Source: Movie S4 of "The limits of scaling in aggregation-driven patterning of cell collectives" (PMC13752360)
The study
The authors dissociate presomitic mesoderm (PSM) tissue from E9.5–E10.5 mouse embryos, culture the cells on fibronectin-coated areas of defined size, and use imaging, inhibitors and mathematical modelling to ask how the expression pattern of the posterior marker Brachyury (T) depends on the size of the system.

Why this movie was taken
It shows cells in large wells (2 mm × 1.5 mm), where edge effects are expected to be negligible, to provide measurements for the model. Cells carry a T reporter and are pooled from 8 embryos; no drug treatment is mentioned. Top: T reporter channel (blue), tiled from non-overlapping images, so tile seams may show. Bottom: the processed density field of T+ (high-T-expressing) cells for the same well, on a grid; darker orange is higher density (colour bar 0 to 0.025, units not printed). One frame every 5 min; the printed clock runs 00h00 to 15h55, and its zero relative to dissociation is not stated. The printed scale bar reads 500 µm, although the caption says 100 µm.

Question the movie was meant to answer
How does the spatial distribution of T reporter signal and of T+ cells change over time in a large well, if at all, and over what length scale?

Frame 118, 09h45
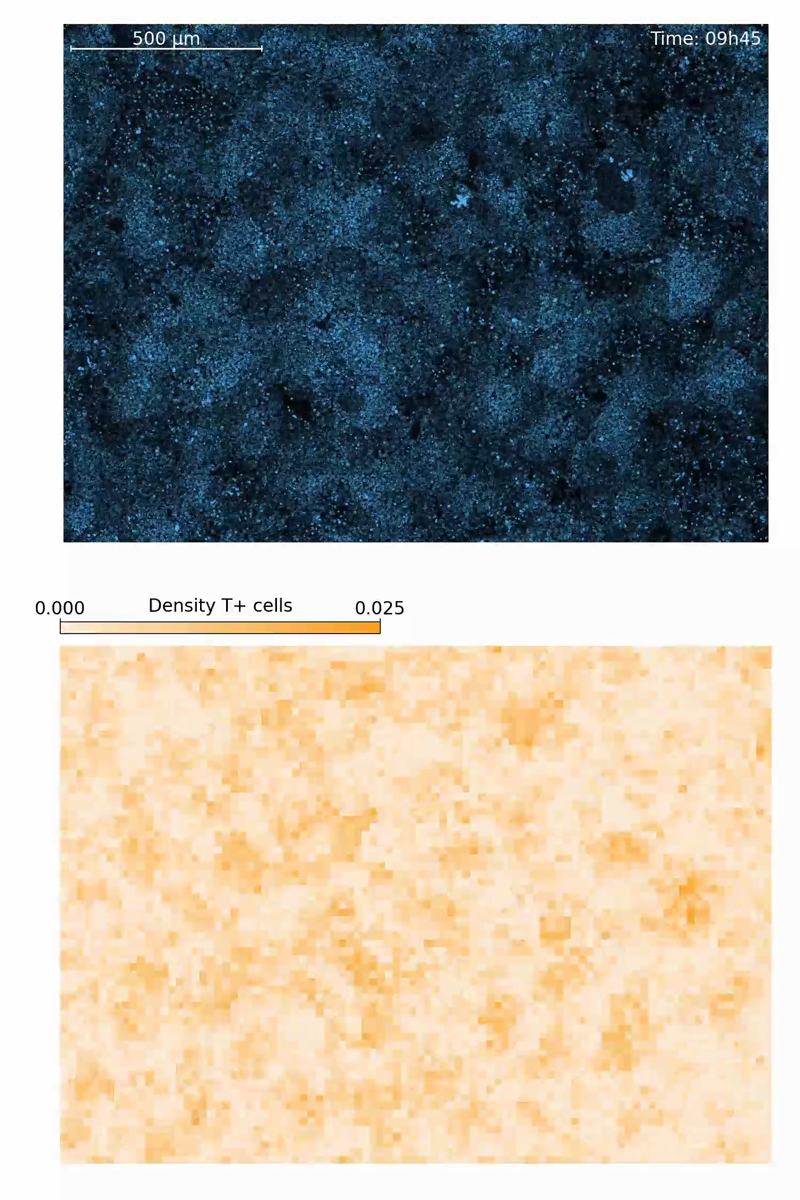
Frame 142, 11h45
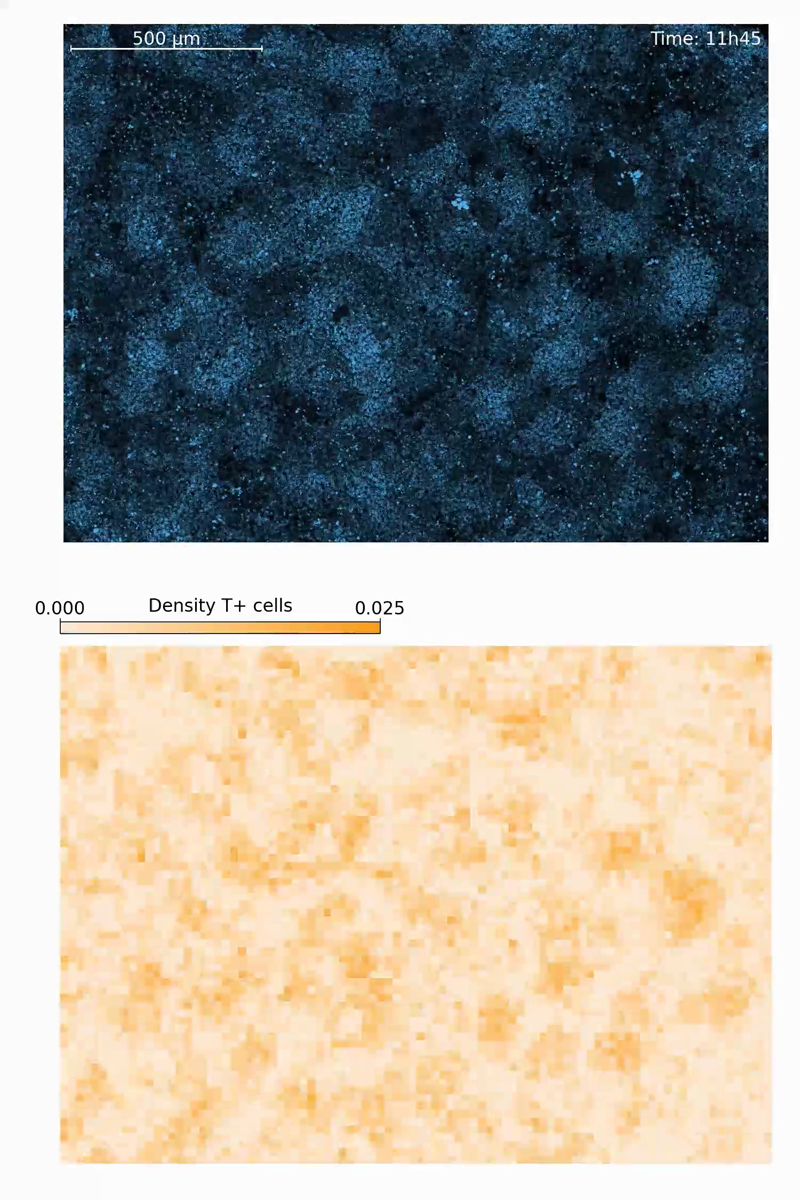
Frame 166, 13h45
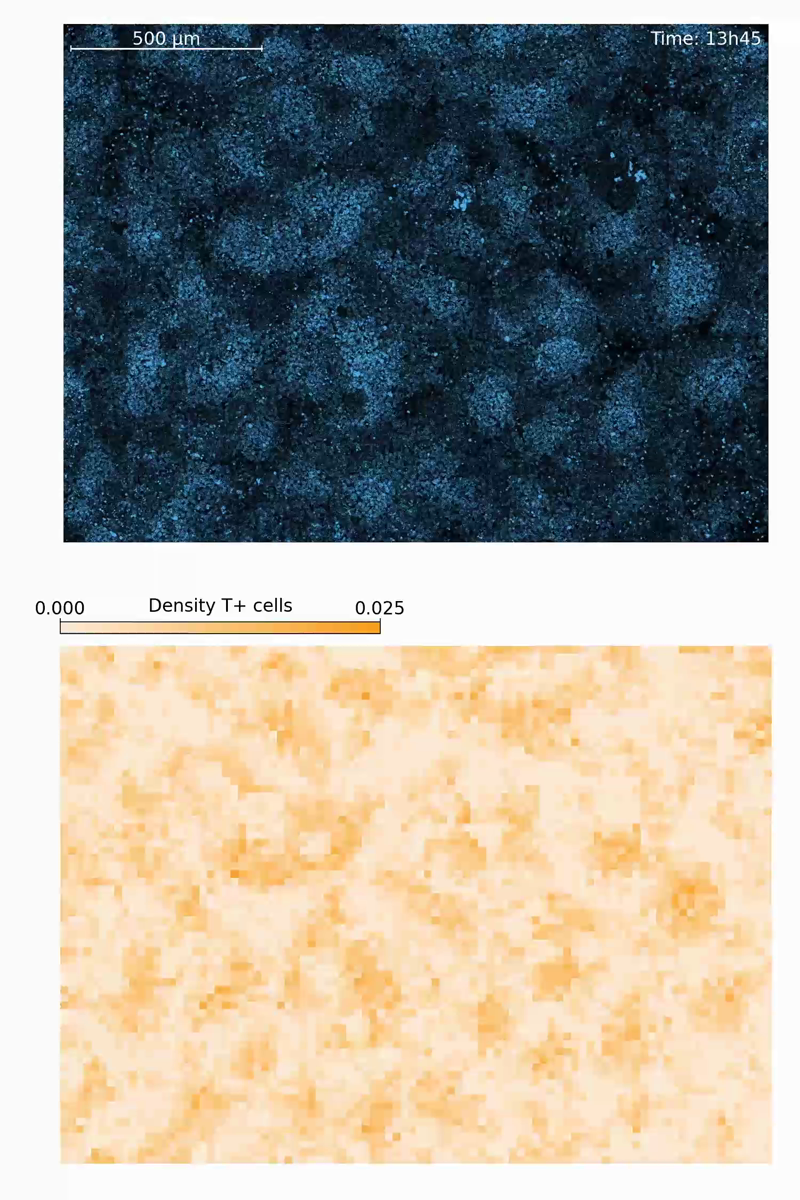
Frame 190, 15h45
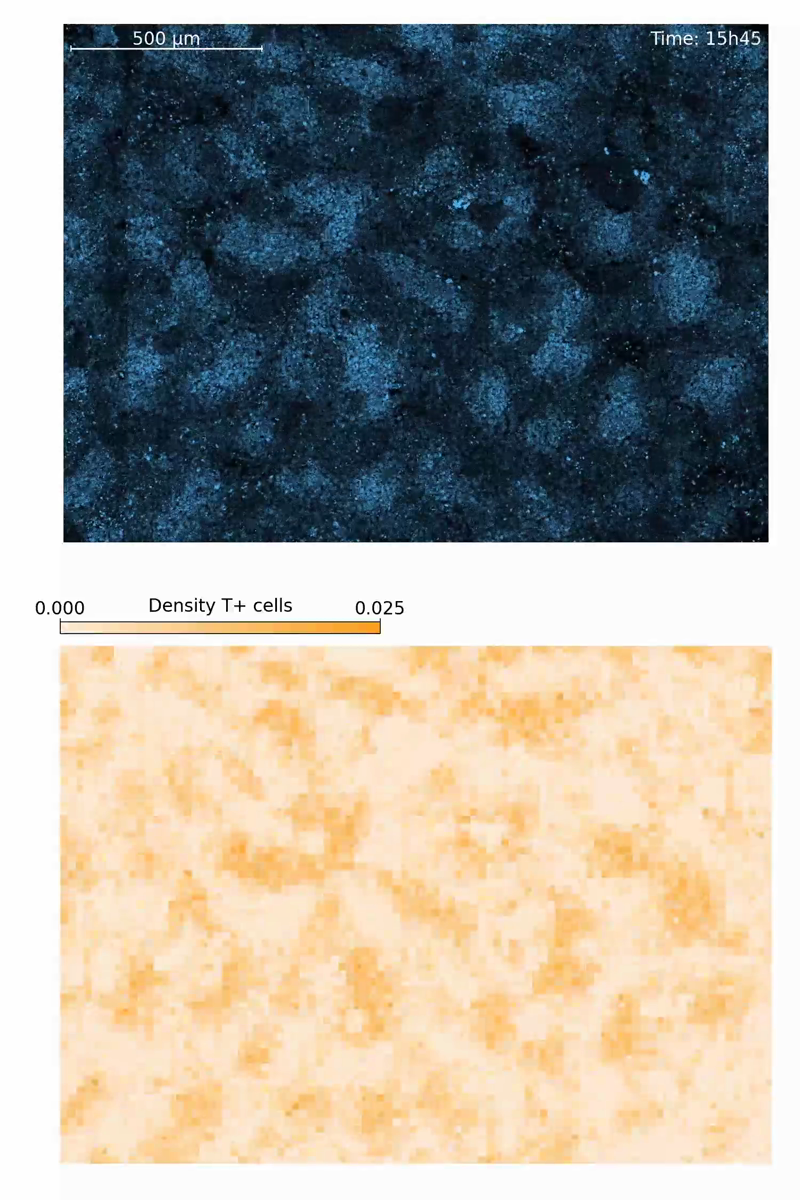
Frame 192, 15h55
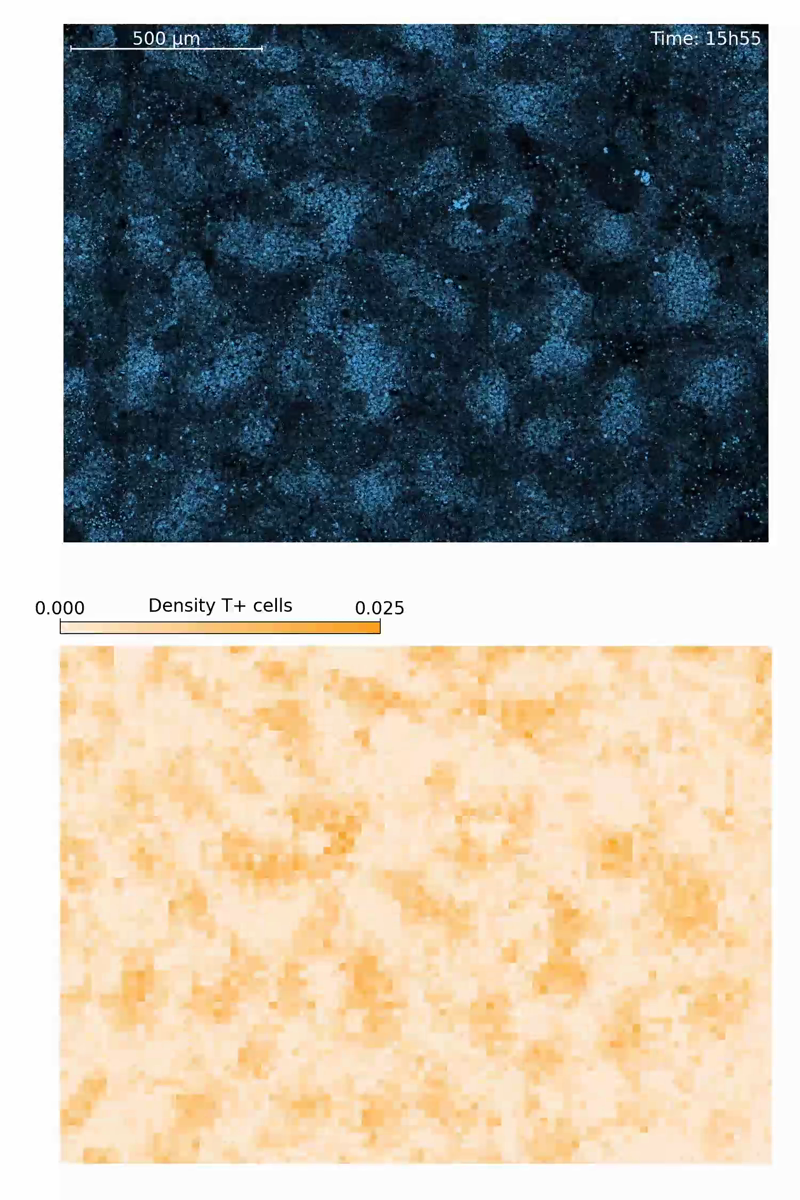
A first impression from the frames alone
The spatial scale of the T pattern settles hours before its contrast does. In the notes, the reporter autocorrelation half-width grows from about 30 to 50 µm by 09h45 and then stays there. Territory-to-lane contrast keeps rising, from about 1.5 at 07h45 to 1.9 at 11h45 and 2.5 at the end. The frames agree: patches sharpen in place and few fuse. Domains formed by adhesive sorting normally keep coarsening, whereas an instability with an intrinsic length, such as local T maintenance plus longer-range repression, fixes its scale early and then gains amplitude. Inference: this slightly favours signal-dependent T regulation, or sorting that arrests. A few hours at fixed length could also be slow coarsening below detection.

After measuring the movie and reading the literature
T patches keep their scale while contrast grows
In three of three wells of mouse tail-bud cells, patches of the posterior gene T kept about the same size for several hours while their contrast rose, as the paper's cell-aggregation model can explain, but in one of two wells filmed longer the patches later widened.

When dissociated mouse tail-bud cells are spread in a large well, T-rich cells gather into many patches. The first reader proposed that the pattern's size settles by 09h45 while contrast keeps rising, and took that as a hint of signal-dependent T regulation.

Half of the observation fails: the T+ density field has no plateau. Its band-mean wavelength rises from 174 to 197 um after 09h45 and its half-width by about 8%.

The T reporter does plateau. Its half-width stays at 52-57 um from frame 119 while amplitude rises by about a third, and its band wavelength is 202 then 200 um. One of two filters leaves a small growth just above zero (x1.04, CI 1.005-1.083). Patch density is constant at about 20 per mm2 in both fields. Of 45 peaks, 31 persist to frame 189 and 14 do not; two candidate fusions appear in one interval. So patches largely, not wholly, sharpen in place. A control mattered: magnifying a frame by 17% moved the high-pass width only 8%, so width alone is blunt.

What is special about 09h45 is less clear. Before it, fine speckle fades while long modes grow, and patch density falls only from 23 to 20 per mm2.

With S1 and the right well of S6, a flat reporter width with rising contrast is seen in three of three wells. Filmed longer, one of two wells leaves the plateau: S6-left, the continuation of S1, widens from 53 to 63-68 um after its contrast levels off; S6-right does not. The plateau can therefore be a stage before coarsening.

The cause is untested in these movies. The paper reports that cells move inward before T levels diverge, that blocking movement blocks the pattern, and that blocking WNT secretion only weakens its late rise. For these large wells it reports exponential mode growth for 500 min and an attraction model with a fastest wavelength of 220 um. An intrinsic-length instability fits, from aggregation rather than repression of T. A fixed wavelength alone does not decide: aggregation and Turing models give similar patterns, and sorting over short windows can be logarithmically slow.

The finding is mainly a real-space restatement of the source's analysis. Left over is the lag of T+ density behind the reporter, in one well, possibly a thresholding effect. No figure or SI could be opened, so the SI may already show it.

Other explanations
1. Local T maintenance plus longer-range repression by signalling (first reader's preference): would also fix a wavelength and is not excluded by these movies. Against it as initiator, from the paper only: JLY blocks patterning, IWP-2 does not, movement precedes T divergence. As main cause ~7%; as late reinforcement likely.
2. Slow adhesive-sorting coarsening: t^(1/3) would give about x1.17 here if the clock zero were dissociation (inference; zero not stated). Reporter band wavelength is unchanged (202->200; x1.17 would give 215) and patch number does not fall, so growth that fast is disfavoured. For: reporter high-pass width x1.04 with CI just above 1, T+ density wavelength up 13%, two candidate fusions. t^(1/5) or logarithmic growth is not excluded. ~15%.
3. Measurement artefact: high-pass filtering compresses width changes, and loss of fine speckle contributes to early width growth. Does not explain constant patch density. ~8% for the late plateau.
4. Encoder smoothing or tile seams: frames 46-58 are heavily compressed but precede the plateau; the plateau is present without and with flat-fielding.

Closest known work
Nearest: PMC13752360 (source; main text opened): same wells, exponential mode growth with a preferred wavelength, then slow coarsening. Left over: the real-space width-versus-contrast curve, and the T+ density scale still rising while the reporter scale is flat.
PMC4752819 (opened, passages): dissociated mouse PSM cells form foci 242 +/- 70 um apart with an intrinsic length scale, unchanged by Notch inhibition; no spacing-versus-contrast time course in the passages read.
PMC10858835 (opened, passages): 1D aggregation-diffusion theory; multi-peaked states are mostly long transients; no cells.
PMC9484667 (opened, passages): adhesive segregation over short windows is transitory, logarithmic or exponents <=1/3, so a few flat hours are weak evidence against sorting.
PMC3280994 (opened, passages): co-culture clusters grow with exponents 0.48-0.74, unlike the flat reporter scale here.
PMC5507405 (opened, passages): skin mesenchyme; Turing and cell-aggregation models give similar patterns, so a fixed wavelength does not separate them.
PMC8389523 (abstract only): power-law domain growth in simulated sorting.

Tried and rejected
Mean wavelength over all modes rose 140->162 um (reporter) and 123->147 (density) after 09h45; for the reporter this was set aside because fixed fine-scale noise is diluted as amplitude grows. Zero crossing and first ACF minimum depend on the filter (plane-detrended reporter zero crossing falls 149->113 um after frame 135). Threshold blob sizes were noisy (reporter median equivalent diameter 115->133 um, mean area 15293->14289 um2). The first magnification control cropped the field; replaced by uncropped. Checks gave no output and were rerun (12, 38). S6-left widening persists with arrows masked. Not run: raw data, the two other large wells, JLY, IWP-2.

